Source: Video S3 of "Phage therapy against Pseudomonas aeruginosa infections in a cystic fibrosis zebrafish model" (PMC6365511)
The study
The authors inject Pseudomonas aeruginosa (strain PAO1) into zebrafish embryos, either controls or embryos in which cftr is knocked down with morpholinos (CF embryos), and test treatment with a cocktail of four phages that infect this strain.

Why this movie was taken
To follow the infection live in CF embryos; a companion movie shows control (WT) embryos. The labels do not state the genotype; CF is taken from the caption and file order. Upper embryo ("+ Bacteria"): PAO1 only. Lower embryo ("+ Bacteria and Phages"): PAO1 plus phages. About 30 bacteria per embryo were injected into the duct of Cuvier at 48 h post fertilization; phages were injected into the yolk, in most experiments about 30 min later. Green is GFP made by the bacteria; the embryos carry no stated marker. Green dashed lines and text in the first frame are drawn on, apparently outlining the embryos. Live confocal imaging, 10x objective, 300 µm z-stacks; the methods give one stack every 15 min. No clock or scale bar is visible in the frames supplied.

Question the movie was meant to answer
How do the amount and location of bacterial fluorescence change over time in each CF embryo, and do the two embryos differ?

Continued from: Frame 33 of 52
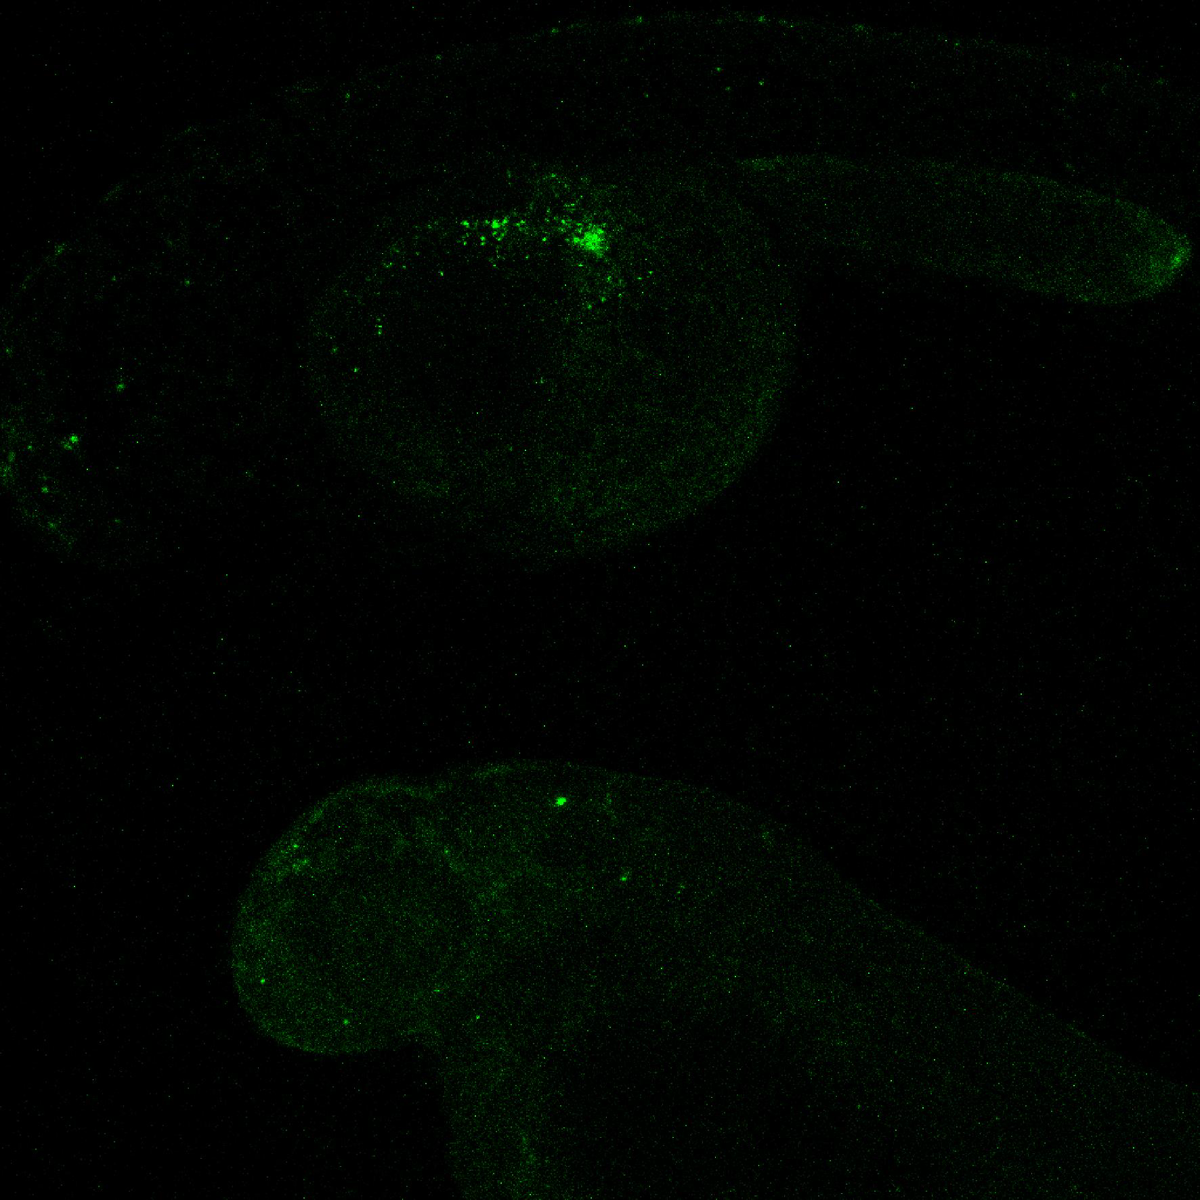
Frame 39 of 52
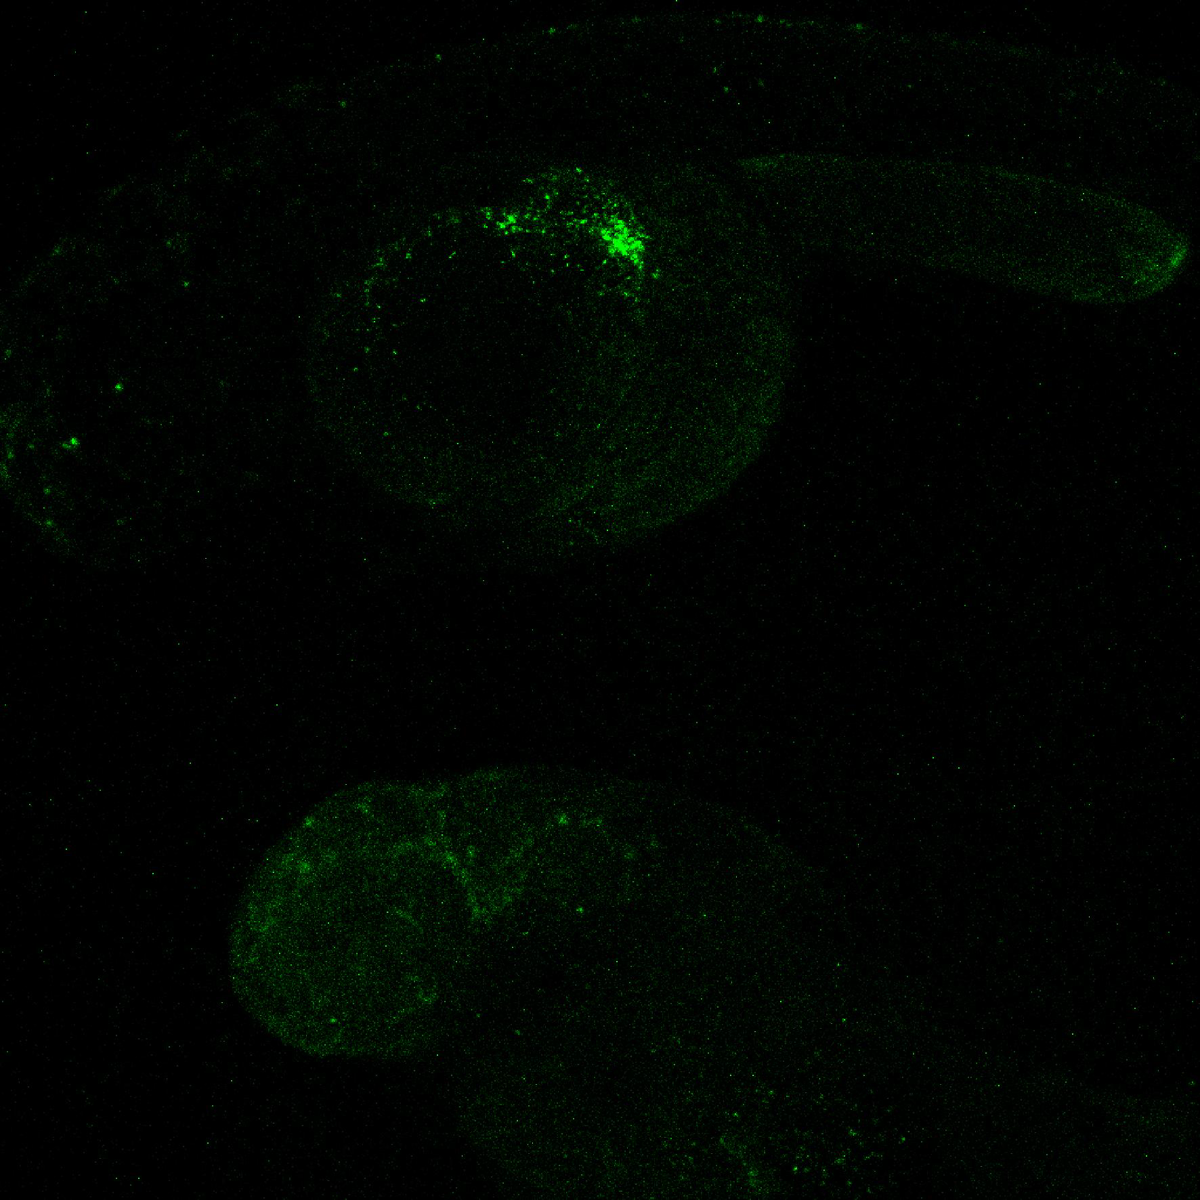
The bacteria-only infection is still growing at the rear clump, which roughly doubles in area, probably through continued division; bright GFP over the yolk rises about 1.7-fold in about 1.5 h (at one stack per 15 min). The clump is now a lumpy mass of merging GFP foci rather than a smooth colony, which would fit packed microcolonies or bacteria-filled phagocytes. It keeps drifting tailward with the neighbouring foci, again favouring carriage by a shared surface layer. Foci also multiply along the front yolk margin, so local spread or growth is no longer confined to the clump's surroundings, while the head foci barely change.

In the phage-treated embryo, the long-lived focus behind the head loses about half its signal between two successive stacks late in the interval. Phage lysis could do this, but the head and trunk also turn or shift, revealing new branching haze, so the focus may have left the imaged depth. Specks return over the yolk at once and outnumber those seen before, with a compact group low on the yolk, supporting the view that their earlier loss was not clearance. They far exceed the scattered noise outside the embryo, so most are probably bacteria, and this embryo is less well controlled than its head suggests.

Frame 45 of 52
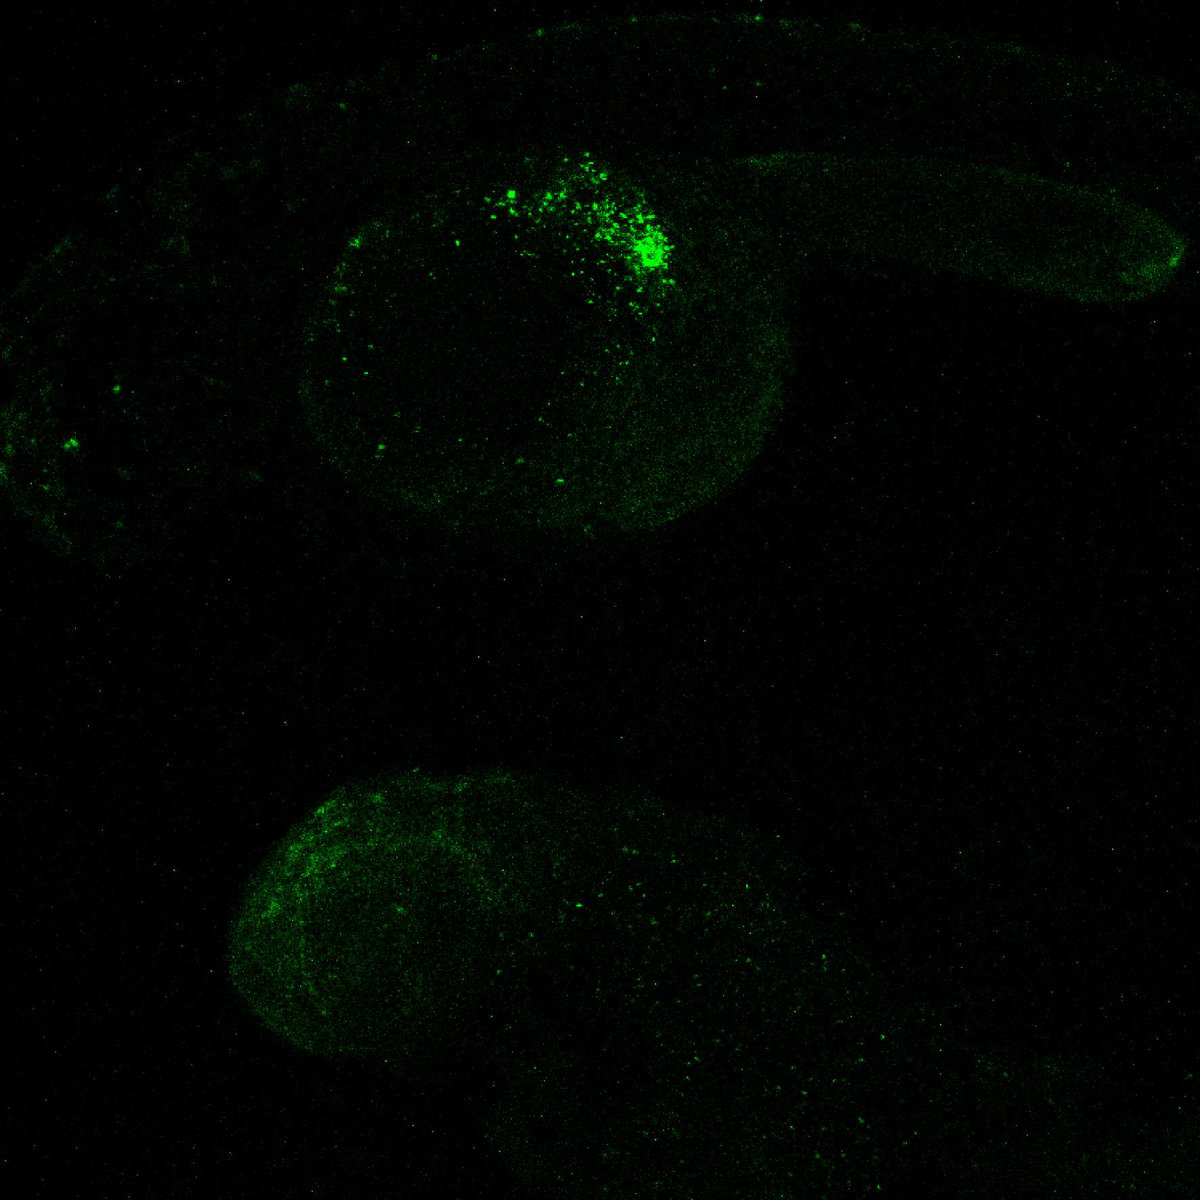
The bacteria-only infection is now both consolidating and spreading. Over about 1.5 h (at one stack per 15 min) bright GFP over the yolk rises about 1.6-fold; the rear clump becomes larger, denser and rounder, while the surrounding foci multiply faster still and brighten into a broad band along the upper yolk, so the clump's share of the signal begins to fall. Continued division probably drives this, with bacteria or loaded phagocytes joining or leaving the mass. Foci also extend farther down the yolk flank, and a few recur near its lower side; local spread explains these better than fresh seeding throughout the body, because the head foci barely change.

The clump still drifts tailward, but the bright front foci shift mainly dorsally. I favoured carriage by one surface layer; that layer must now be deforming, or cells are moving independently.

The phage-treated embryo forms no comparable mass, but its specks about double in number midway, from roughly thirty to over sixty, and spread from the yolk across the front trunk before easing to about fifty. Tissue haze fades meanwhile, so better exposure of the whole tissue does not explain the rise; bacteria have multiplied, dispersed or come into view as the animal shifts. The focus behind the head keeps dimming and is lost into the haze, which still does not prove lysis.

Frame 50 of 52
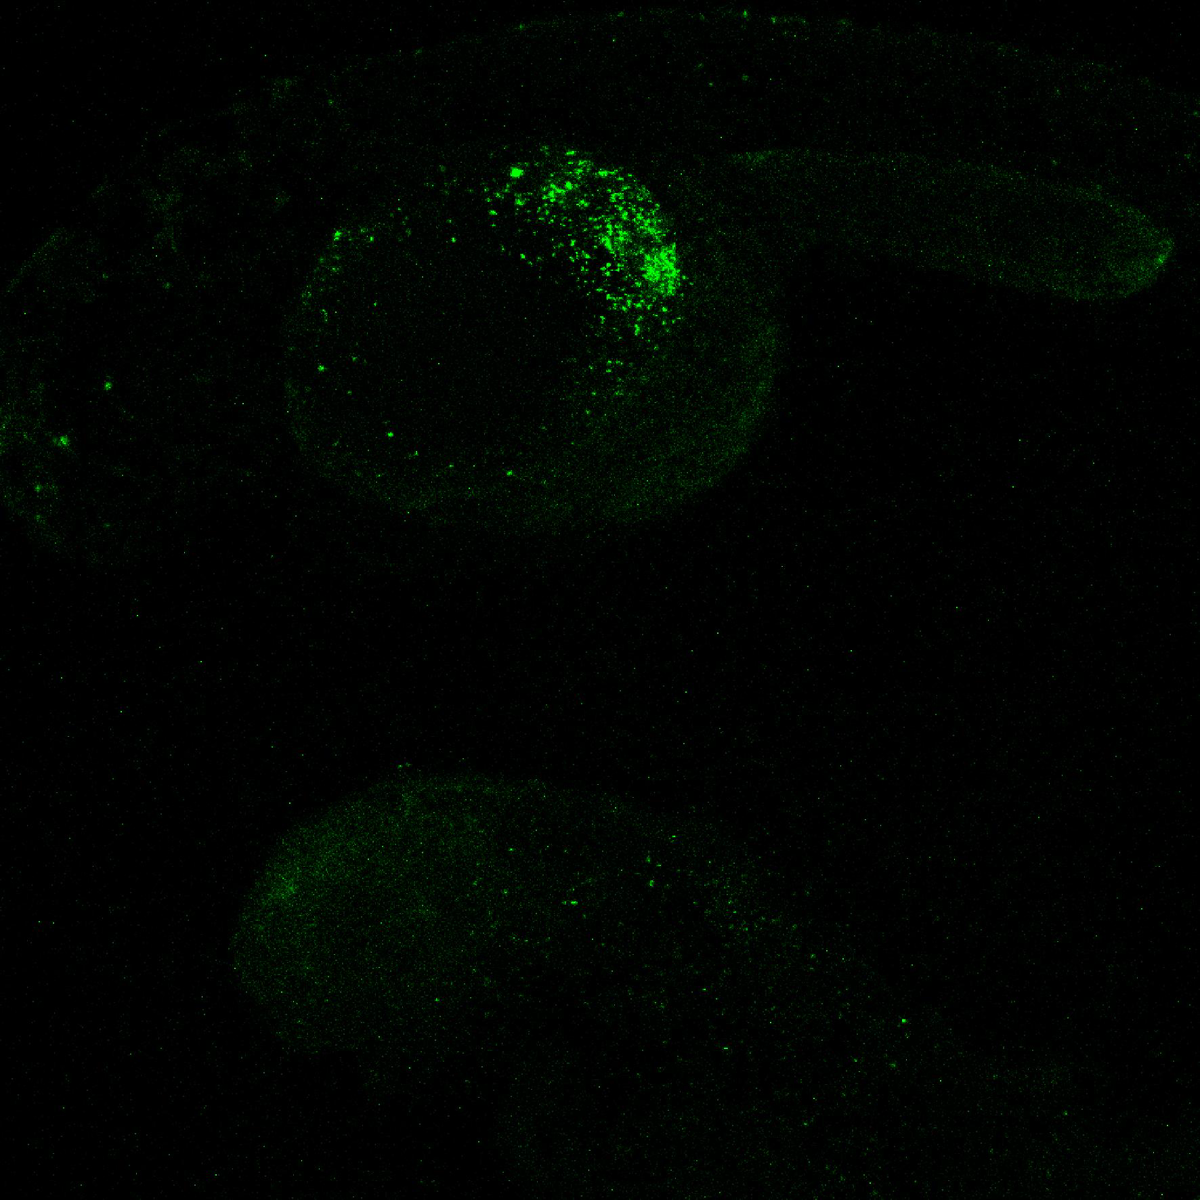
The bacteria-only infection now grows more by spreading than by packing. Over about 1.25 h (at one stack per 15 min) bright GFP over the yolk rises another 1.5-fold, but the rear clump's share of it falls from about a half to under a third. The clump loosens into a broader, grainy patch along the upper yolk edge, mainly in the last two or three stacks, while the foci between it and the front multiply, brighten and extend down the flank. Division probably supplies the added signal. The loosening could reflect bacteria dispersing, infected phagocytes moving off or bursting, or stretching of the surface layer that holds them. The largest front focus also enlarges, suggesting a second growth site. Sparse foci low on the yolk come and go between stacks, whereas head foci move only with the embryo, so the low ones may ride in mobile cells or slip out of view.

The phage-treated embryo still forms no mass. Its specks over the yolk and front trunk hold near fifty at first, then fall to about thirty. This is the decline that lysis or phagocyte killing would give, but the tissue haze fades too and the animal shifts, so loss from the imaged depth is equally possible. Its head haze fades as a sheet, more likely from tissue or focus than bacterial loss.

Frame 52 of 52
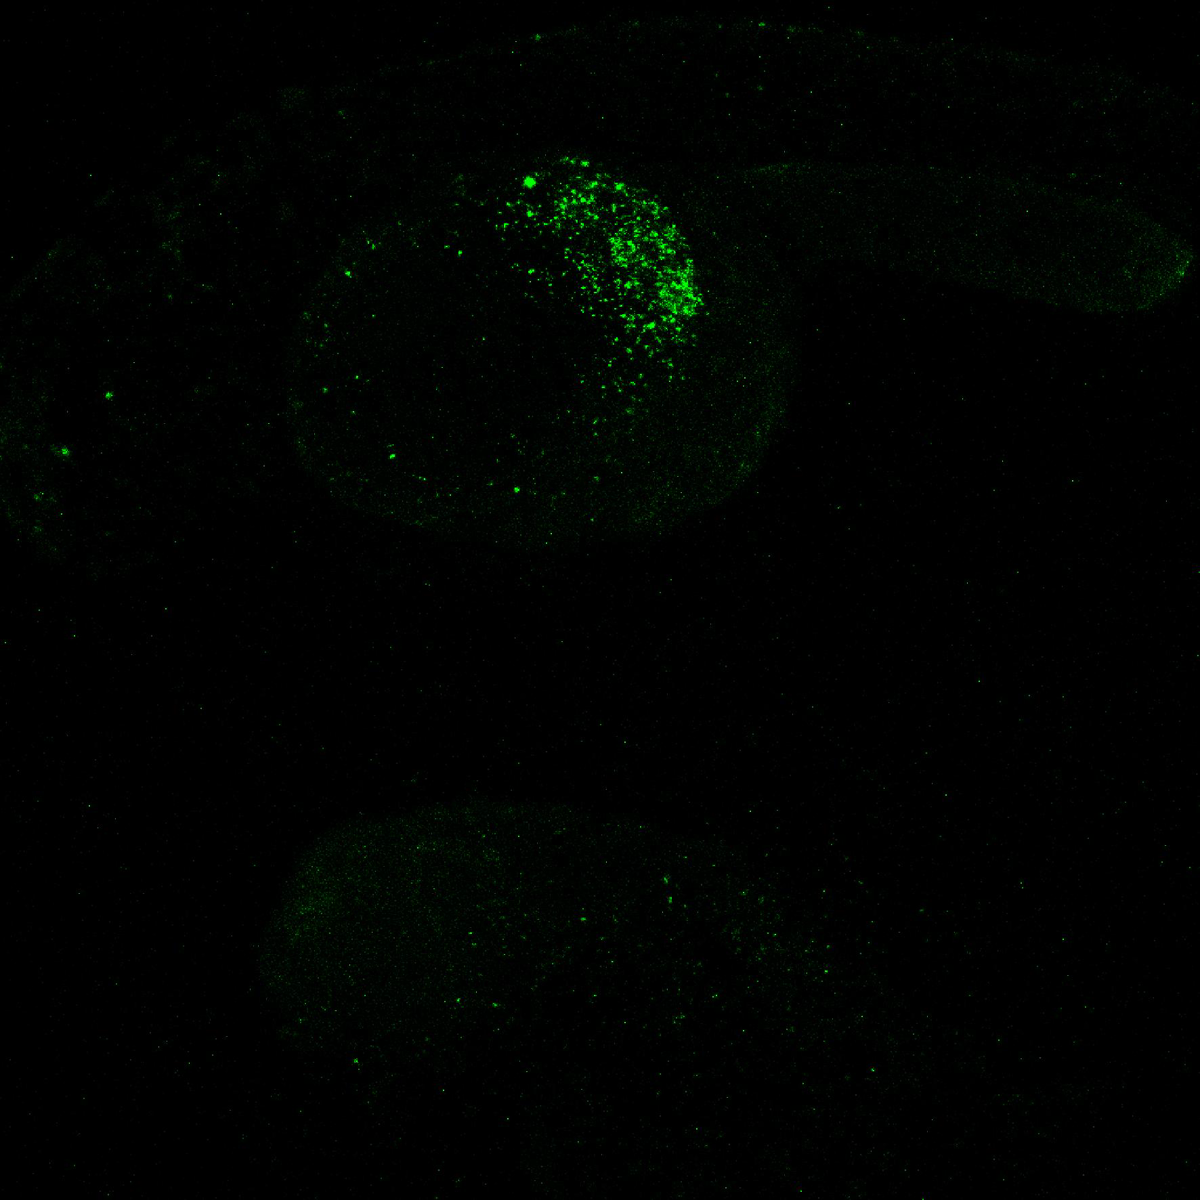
The bacteria-only infection still covers the upper yolk as a grainy patch, now with little measurable growth: bright GFP rises only slightly in the first 15 min (at one stack per 15 min), and more small foci reach down the flank. In the last stack the rear clump looks looser and dimmer, but this need not be dispersal. Both embryos move together there, the clump moves exactly as far as the yolk, and tissue haze, head foci and clump all fade at once. A change of imaged depth or sensitivity therefore probably explains most of this last step, although the loosening itself had already begun. Haze falls more than the bacterial foci do, consistent with a non-bacterial origin.

After roughly 11.5 h, the untreated embryo carries a large but still localized infection, with little gain in the head since early on. The phage-treated embryo holds about thirty small foci over yolk and front trunk, well above the noise outside it, but no mass. That fits phages restraining growth without proven clearance, but one pair cannot exclude differences in inoculum, immunity or imaged depth, or show Cftr's contribution.

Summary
Bacteria injected into the blood can spread through an embryo, be engulfed by phagocytes, or settle and divide; lytic phages add killing. GFP shows only the bacteria. The opening stack is held for six frames; times assume it directly precedes frame 7, at one stack per 15 min (the companion movie's clock reads 14 min). At the start one focus is already visible behind the phage-treated embryo's head. By about 0.25–2 h, foci are clear in the head and over the yolk of the bacteria-only embryo, and in the head and trunk of the phage-treated one. The bacteria-only infection then expands over the upper yolk, its bright GFP area doubling about every 2 h, probably by division. A clump condenses by about 5.5 h, enlarges and drifts tailward, then loosens into a broad, grainy patch from about 10.5 h, while head foci barely change after about 2 h. The phage-treated embryo keeps its main focus nearly constant until about 7.5 h, then loses it by about 9 h as the animal shifts. Specks over its yolk and trunk rise to over sixty at about 9 h and fall to about thirty by 11 h, consistent with restrained growth but not proven clearance.

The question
The movie answers this partly. Bacterial fluorescence in the bacteria-only embryo rises from undetectable (frame 1) to about ten front-yolk foci (frame 14), a clump with satellites (frames 33 and 45) and a broad upper-yolk patch reaching down the flank (frame 52). In the phage-treated embryo, a few head and trunk foci (frames 14 and 33) give way to yolk and trunk specks that peak near frame 42 and decline by frame 50, without a mass. This agrees with the caption's rise and later reduction, but tissue haze fades over the same decline. The embryos clearly differ by the end. The cause is not settled: this is one pair, inocula are unverified, and the lower embryo moves and lies partly outside the view. Nor does the WT movie settle Cftr's part: as supplied it is unlabelled, and yolk foci grow only in its lower embryo, which the caption calls phage-treated.

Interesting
First, the bacteria-only infection grows on the upper yolk while head foci stay nearly static (frames 14–52). The yolk surface may be a permissive niche, or phagocytes may restrain head bacteria. The contrast is clear, the cause uncertain; labelled vessels and macrophages, or injection at another site, would test it.

Second, the clump holds about 60% of the bright yolk signal until frame 41, then under a third by frame 50. Infected phagocytes could be bursting or leaving, bacteria dispersing or dividing faster outside, or the yolk surface stretching. I am fairly sure of the loosening through frame 51, not the mechanism; frame 52 is dimmed and shifted as a whole. Faster imaging with labelled phagocytes, surface cells and a death dye would separate these.

Third, in the phage-treated embryo one focus stays nearly constant for over 7 h and is then lost (frames 37–42), while specks multiply over yolk and trunk (frames 34–42). The steady focus could be contained bacteria or an autofluorescent cell. The specks suggest bacteria persist or relocate, perhaps including resistant ones, but movement keeps my confidence low. Immobilized embryos, labelled phages, plate counts and phage-sensitivity tests on recovered bacteria would help.

